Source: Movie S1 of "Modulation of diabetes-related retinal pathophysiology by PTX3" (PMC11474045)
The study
The authors ask what pentraxin 3 (PTX3), a secreted pattern recognition protein of innate immunity, does in the diabetic retina. They use diabetic mice with and without the PTX3 gene, and human retinal and microglial cells in culture.

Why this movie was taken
It is part of the tests of PTX3 on microglia. Live human microglia (HMC3 line) were cocultured with apoptotic bodies made by treating human retinal microvascular endothelial cells and human retinal astrocytes with staurosporine. The bodies were tagged with pHrodo Red succinimidyl ester, a dye that brightens in acidic compartments; the authors read red signal as apoptotic bodies accumulated inside microglia. Cell outlines are not labelled, and only red is seen in the frames supplied. Two panels, labelled in the frames: left, Control; right, PTX3 (recombinant PTX3 added; dose for this assay not stated in the main text). TIRF microscope, one image every 12 min up to 4 h; 20 frames. No clock or scale bar is seen in the frames supplied.

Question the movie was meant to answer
Does recombinant PTX3 affect how much apoptotic material human microglia take up over time?

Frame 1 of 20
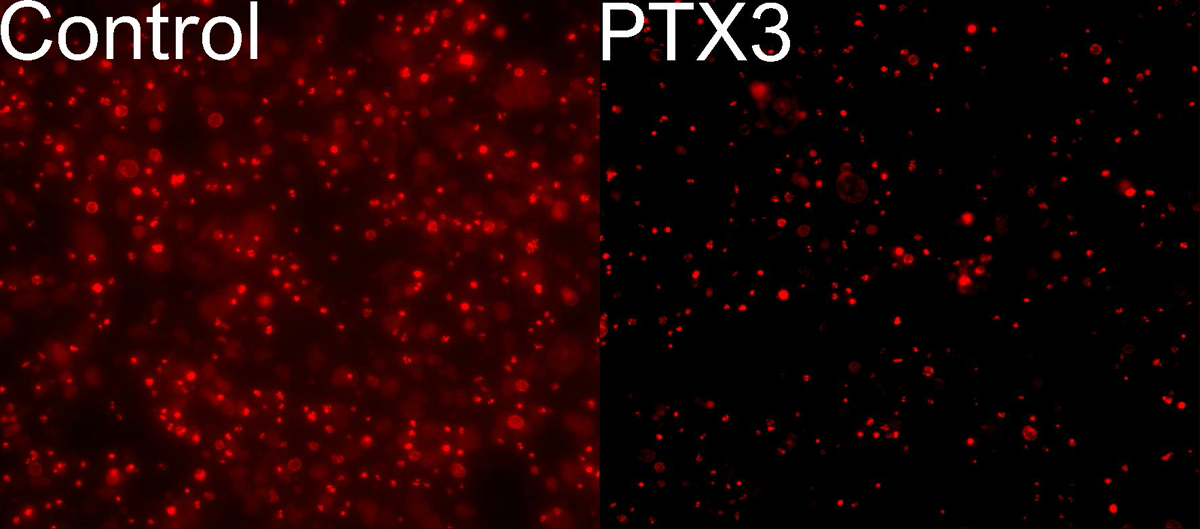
Microglia clear dying cells by efferocytosis: they recognise "eat-me" signals such as exposed phosphatidylserine, wrap the apoptotic body in membrane by actin-driven engulfment, and pass it into phagosomes that acidify and fuse with lysosomes. Here the meal is debris from retinal endothelial cells and astrocytes. Its pHrodo tag brightens as pH falls, so the signal reports both uptake and phagosome maturation. PTX3 is known from other work to bind apoptotic cells and, depending on context, to hinder or help their clearance; the experiment asks which way it pushes human microglia.

At the outset, both cultures already hold many scattered pHrodo-positive bodies, from compact puncta to larger, faint rings that are probably labelled at their surfaces. Few gather into groups that would suggest loading inside one cell, so many are probably still outside, since pHrodo keeps weak fluorescence at neutral pH. Early uptake cannot be excluded, because the microglia themselves are invisible.

The starting points differ: control has denser bodies and a diffuse haze, probably from material above the focal plane, whereas the PTX3 field is sparser and dark. Unequal body density, focus or display could explain this, so PTX3's effect must be judged by each culture's change from its own baseline.

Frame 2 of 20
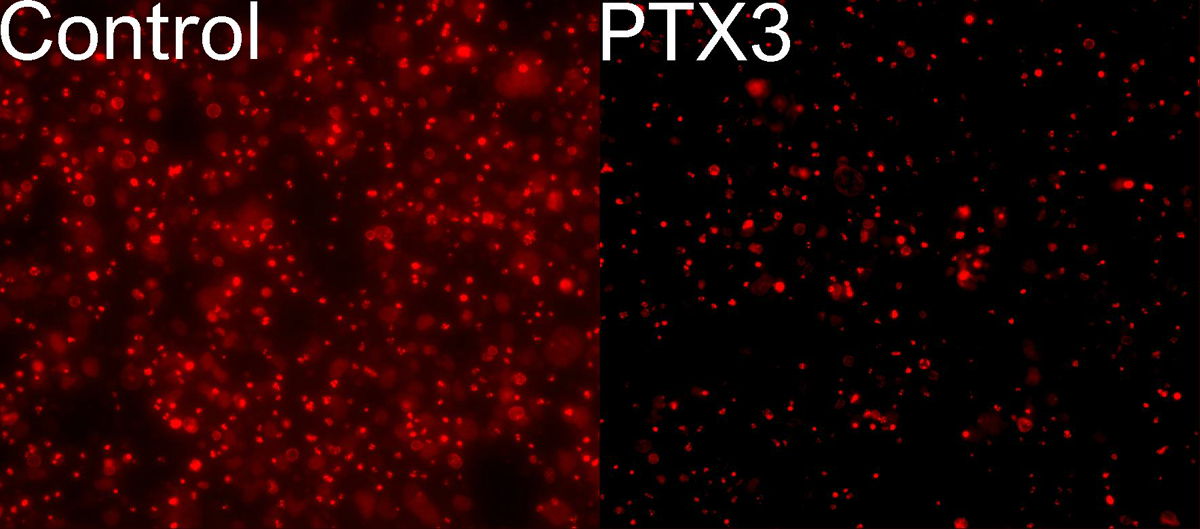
Apoptotic bodies are still arriving at the cell layer, so over these 12 minutes the microglia are probably being supplied with more prey than they are visibly taking in. In control, most bodies keep their places relative to one another, as expected if they are stuck to cells or to the dish. New puncta and full-sized, weakly labelled rings have appeared among them, including a touching pair of rings in a spot that was empty before. Settling from the medium explains whole rings turning up at once better than phagosome acidification, which should brighten bodies already in place. Some new puncta could still be fresh phagosomes.

The PTX3 culture also gains bodies, some beside the small central cluster. That cluster could mark a microglial cell gathering debris, or just clumped bodies. Because both cultures gain signal, this interval shows no clear PTX3 effect, and rising body counts this early should not be read as uptake alone.

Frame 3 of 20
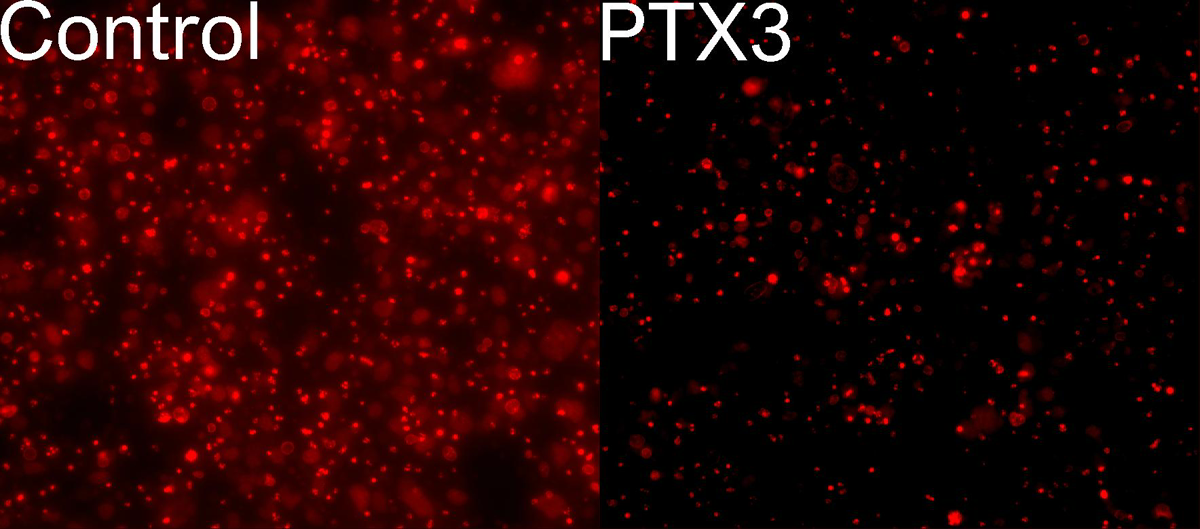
Apoptotic bodies keep arriving, but in the PTX3 culture they fill in groups that were already there rather than being drawn into new ones, so microglia are not yet visibly gathering debris. The central PTX3 cluster keeps its members and their spacing while its dim parts brighten and a punctum joins its edge. Nearby, four puncta that held the same spacing earlier now stand out as a small rosette around a larger dim body lying between them. Bodies attached to a hidden cell would hold formation like this; so would bodies stuck to the dish or to one another.

In control, a loose ring of puncta around a hazy centre gains a bright body at its edge, while two large bodies on its rim shift slightly relative to their neighbours. They may be riding on a moving cell or its membrane. Two broad, faint masses, each several times wider than the ring-like bodies, also brighten again. They could be cells filling with acidified debris, or clumps sinking towards the illuminated layer.

Most other control bodies hold their arrangement, and there is no general brightening that would indicate widespread phagosome acidification. PTX3 still shows no clear effect on uptake.

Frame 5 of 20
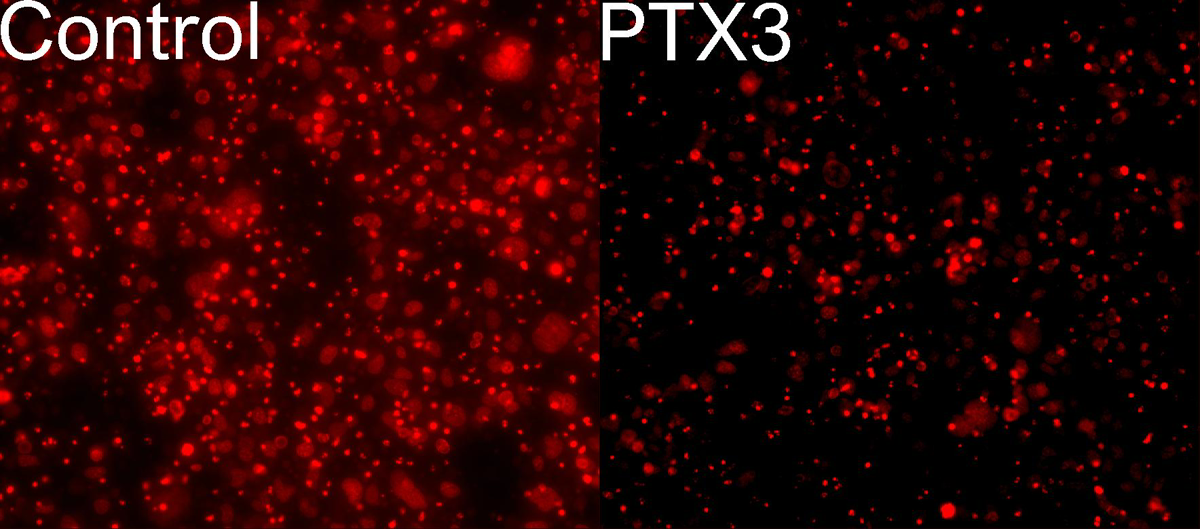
A microglial cell in control is probably filling with acidifying debris, seen as a broad mass, the largest in the culture, that becomes one of its brightest objects. Its signal above background rises about one and a half times over these 24 minutes, more than doubling since the start. It gains even in the first 12 minutes, when both cultures lose sharpness, so focus alone does not explain it; a clump pressing closer to the glass still could.

In the last 12 minutes many weakly labelled bodies in both cultures become fuller and more distinct, and some rings in control look filled. Such a synchronous change, with control haze resolving into discs, fits a different focal plane or further settling better than widespread acidification. A hazy patch at the control culture's left margin also becomes a bright, lumpy group, as expected of a cell holding several meals or of clumped bodies coming into focus.

In the PTX3 culture, the central cluster fills in and the large, dim, grainy bodies near it brighten too. The paired bodies in control now move with their neighbours, weakening my earlier suggestion that they ride on a moving cell. Both cultures gain signal, so PTX3's effect is still unresolved.

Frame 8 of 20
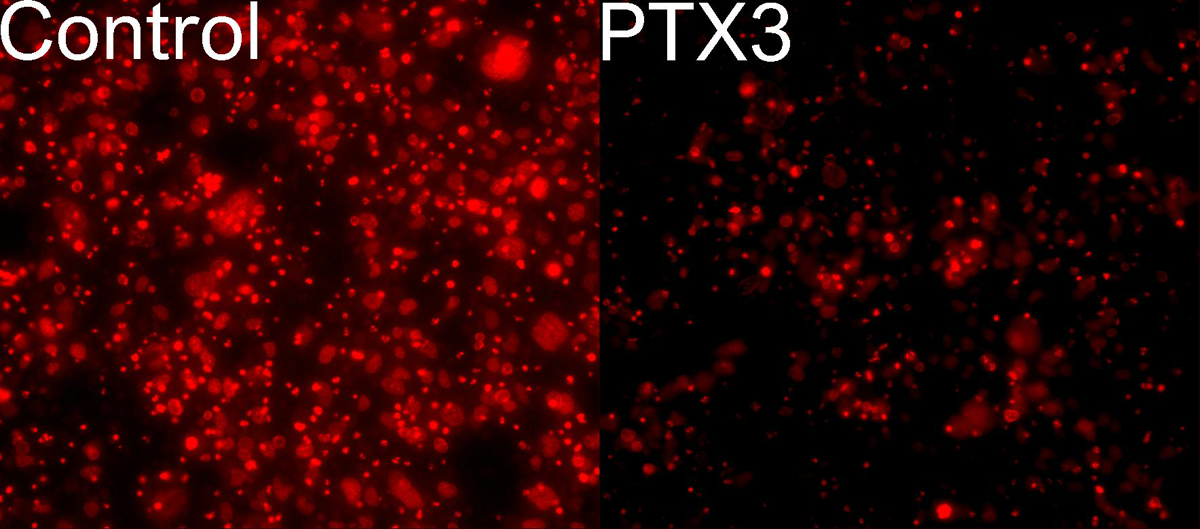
In control, an unseen cell has probably swept up nearby debris, the clearest gathering so far. Beside a large hazy body, about half a dozen separate puncta draw in over 12 minutes, some by several of their own widths, and pack around a dim body; 12 minutes later they form one compact, bright knot. The same puncta can be followed into it, and the ground they leave turns darker than before. A cell retracting or rounding up with debris stuck to it would do this, as would processes dragging prey inward; settling would not. Engulfment is unproven, and the knot's brightness may come from stacking as well as acidification.

On the other side of the hazy body, many puncta and larger bodies also start to converge on a dark space, more slowly, as if a wider cell were pulling on them. With PTX3, no comparable convergence appears.

The whole control culture grows hazier, then abruptly sharper and brighter in the final step, which favours focus over widespread acidification. Control's largest mass keeps brightening through the blur, so its rise is better evidence of loading. With PTX3, the central cluster persists but small puncta fade and larger bodies blur, probably also defocus. I would not read this as reduced uptake.

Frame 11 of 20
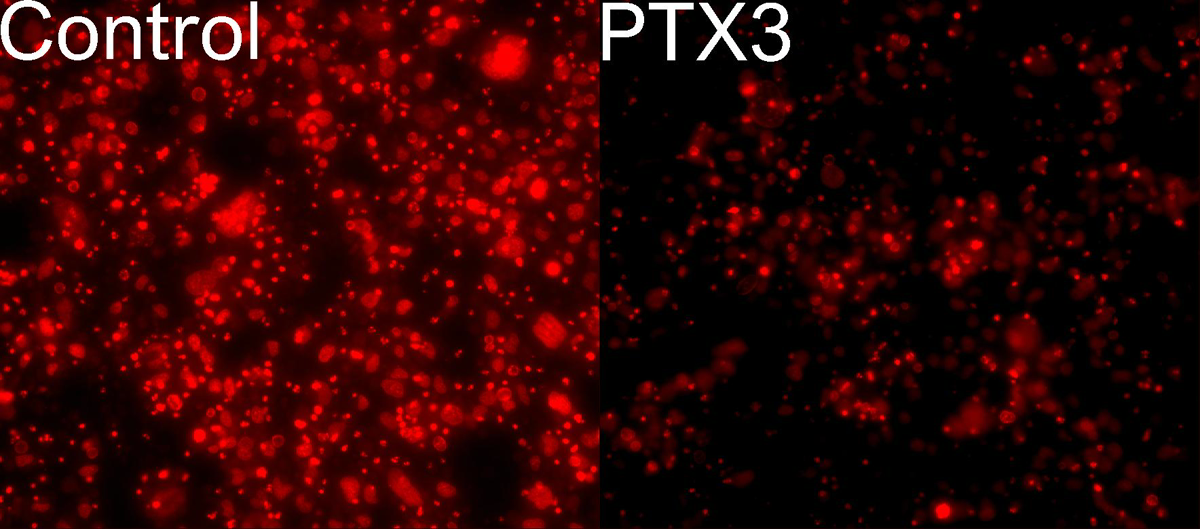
An unseen cell in control, or several acting together, is now pulling debris in from several sides. Most puncta and larger bodies around the dark space beside the large lumpy mass move towards it, some by about their own width. A ring and several dim bodies on the far side shift the same way and close up into a brighter, nearly continuous chain. Convergence from different sides rules out simple drift; contraction of a cell or cell layer carrying attached bodies would produce it. The puncta stay separate, so this shows tethering and traction rather than engulfment. With PTX3, bodies move far less and no such convergence is seen.

The lumpy mass itself brightens step by step while the knot of puncta from the last note keeps its form and brightens slightly, as expected of several meals acidifying in one cell. A separate large, sharply outlined body elsewhere in control brightens as well.

Brightening is not special to control, however. Large bodies in both cultures gain roughly a fifth over these 36 minutes, and the PTX3 clusters brighten while holding their places. Many PTX3 puncta soften at the same time, so a depth shift may contribute. The cultures now differ more in how debris moves than in how it brightens.

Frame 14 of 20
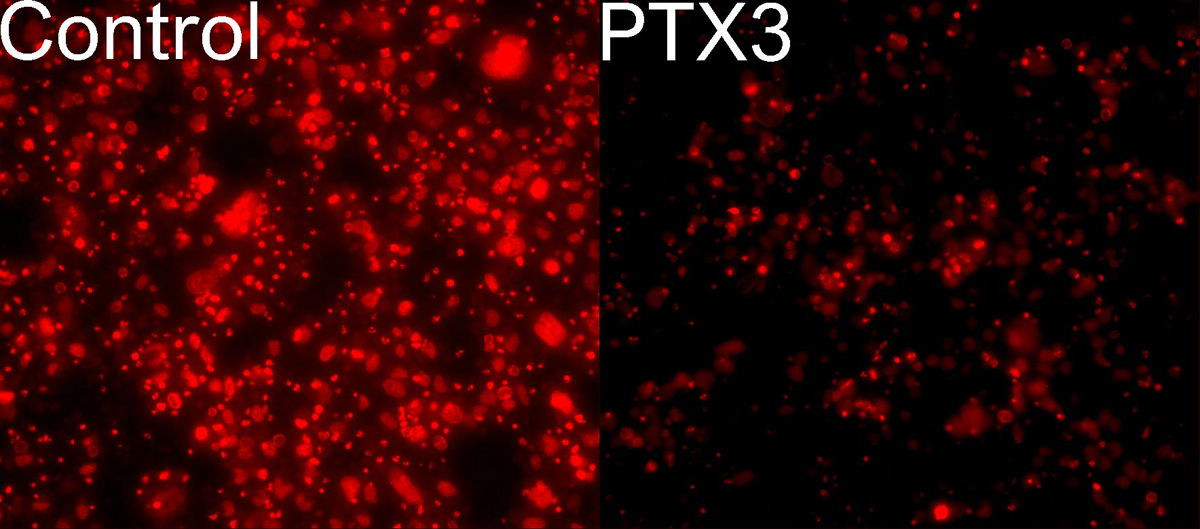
The pulling on debris in control slows but continues: bodies around the dark space still converge on it, at about half the earlier rate, and have nearly come to rest by the end. The contracting cell or layer has probably reached its limit, or its load resists further movement. The puncta remain separate, so most are still not visibly engulfed.

The large lumpy mass beside them brightens a little more until its lobes begin to merge, as expected if one cell holds several meals in increasingly acidic phagosomes. Part of it has reached the top of the display range, so merging lobes need not mean fusing phagosomes. The separate large body elsewhere in control also brightens further, making local acidification there possible too.

With PTX3, the clusters retain almost the same members and arrangement, while the clusters and the large, dim bodies around them fade by roughly a tenth or more. Loss across isolated and clustered bodies alike suggests bleaching or a focus change rather than digestion, which should vary from phagosome to phagosome. The cultures now diverge in the direction expected if PTX3 limits traction, uptake or acidification, but that remains a tentative reading.

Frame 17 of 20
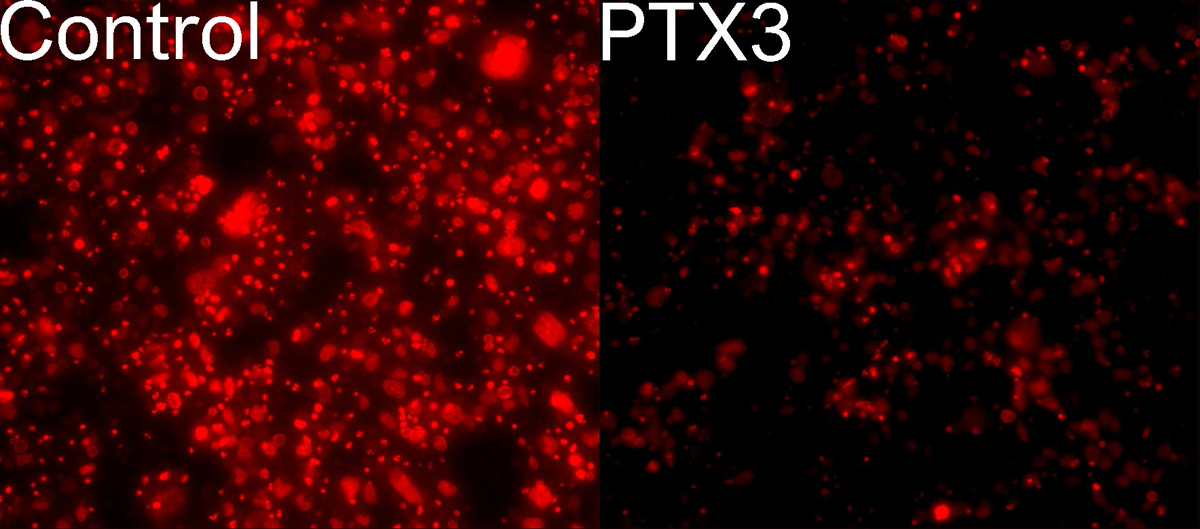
A large loaded body in each culture loses its signal during this interval, so selective loss is not peculiar to PTX3. With PTX3, the large, grainy body among the lower clusters drops to about a third of its brightness over 24 minutes, leaving a faint remnant, while puncta at its corners stay put. Over the same time an oval, hazy body in control fades by more than a third, and the puncta around it also persist. A cell or body that ruptured or leaked, or compartments that lost their acidity, would fade like this with attached debris left behind. Retreat from the thin illuminated layer is also possible. Neither loss shows uptake.

Elsewhere in control, microglia appear to hold what they have. The pulling of debris towards the dark space has almost stopped. The large lumpy mass is close to the top of the display range and gains little, while the knot beside it looks more solid and rounded but grows slightly dimmer overall. That fits tighter packing better than further acidification, and the hidden boundaries do not show that phagosomes have fused.

The remaining PTX3 clusters neither expand nor clearly brighten over the interval, but control now gains little either, so these 36 minutes add no evidence for a PTX3 effect.

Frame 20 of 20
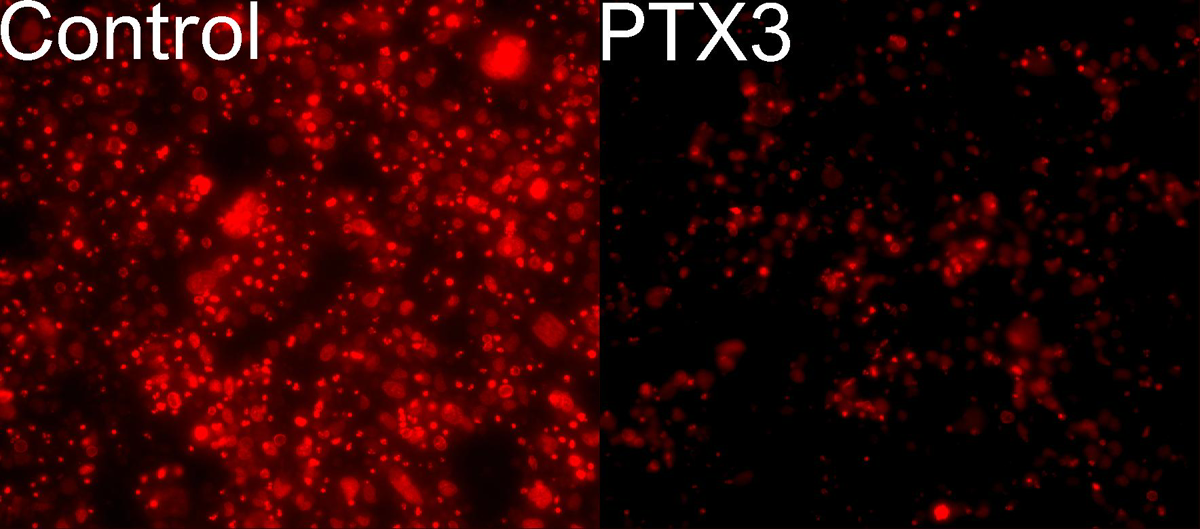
The microglia appear to have reached a plateau, with neither culture showing clear new gathering of debris over these last 36 minutes. In control, the largest mass, the lumpy mass and the knot stay bright but no longer grow, although display saturation would hide a further rise in their brightest parts.

Other bodies are now losing signal unevenly. The separate large control body that had brightened earlier dims by more than a quarter while its outline stays distinct, and a middle link of the chain fades so that the chain breaks up. A hazy body beside the lumpy mass and the background haze hold steady, so uniform bleaching cannot explain this. Phagosomes losing acidity, contents leaking or being digested, or single bodies moving out of the illuminated layer are all possible; local focus differences may add to it.

With PTX3, the clusters largely keep their arrangement and many dim bodies weaken by about a tenth. The rosette loses its surrounding dim signal and its puncta look crisper. Because control bodies fade to a similar degree, dimming with PTX3 is poor evidence of impaired acidification.

Over the whole movie, convergence of debris was clear only in control, consistent with PTX3 limiting the microglia's handling of prey, whereas brightening occurred in both. Unequal starting density and invisible microglia mean these fields alone cannot establish an effect on uptake; uptake per cell would be needed.

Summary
Microglia clear dying cells by binding apoptotic bodies, engulfing them and acidifying the phagosome, which brightens pHrodo. From 0 to 24 min, bodies mostly settled onto both cultures and filled in existing groups. By 84 min, clusters and large bodies were brighter in both, although settling and focus shifts contributed. In control, the largest mass brightened from the start, even while the field blurred, as expected of a cell loading and acidifying debris.

The clearest gathering came in control between about 60 and 84 min: separate puncta drew together into a compact knot, leaving bare ground, probably moved by an unseen cell. Nearby, many bodies converged on a dark space from several sides from about 48 to 156 min, fastest before 120 min. They mostly stayed separate, which shows traction rather than engulfment.

With PTX3, clusters kept their arrangement and brightened until about 120 min, then dimmed. From 156 to 180 min one large body in each culture faded selectively. By 228 min neither culture was visibly gathering more, and signal was being lost unevenly.

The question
The movie answers partly. It is consistent with PTX3 reducing microglial handling of apoptotic material: only control shows a knot being gathered (frames 6 to 8) and sustained convergence of debris (frames 5 to 14). Brightening separates the cultures less well, since large bodies in both gained about a fifth from frames 8 to 11 and differed only later, when PTX3 dimmed (frames 11 to 14). Control ends with far more total signal, but it began denser and hazier (frame 1), and the PTX3 background is displayed as black, so neither totals nor fold changes can be compared safely. With the microglia unlabelled, one field per condition, and bound and engulfed bodies not separated, neither uptake per cell nor the size of any PTX3 effect can be established.

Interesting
First, control debris is pulled inward over a wide area, while PTX3 debris barely moves after frame 6. PTX3 might weaken tethering or traction, or the PTX3 field might simply hold fewer active cells. Confidence is moderate in the difference between these fields, low on the cause. Label membranes and actin, add a pH-insensitive second dye, and repeat without microglia.

Second, strong brightening in control is concentrated in a few large masses (frames 1 to 14). A few microglia may do most of the clearing, or prey may differ in "eat-me" signals. Confidence is moderate that brightening is uneven, low on the cause. Track signal per labelled cell, with annexin V and separately tagged endothelial and astrocyte bodies.

Third, single large bodies lose signal late while neighbours hold theirs: one in each culture over frames 14 to 16, and another in control over frames 14 to 20. Leakage, loss of acidity, digestion or movement out of the illuminated layer could each explain this. Confidence is high that the loss is uneven, low on the cause. Add a viability dye and confocal stacks, with bafilomycin as a loss-of-acidity control.

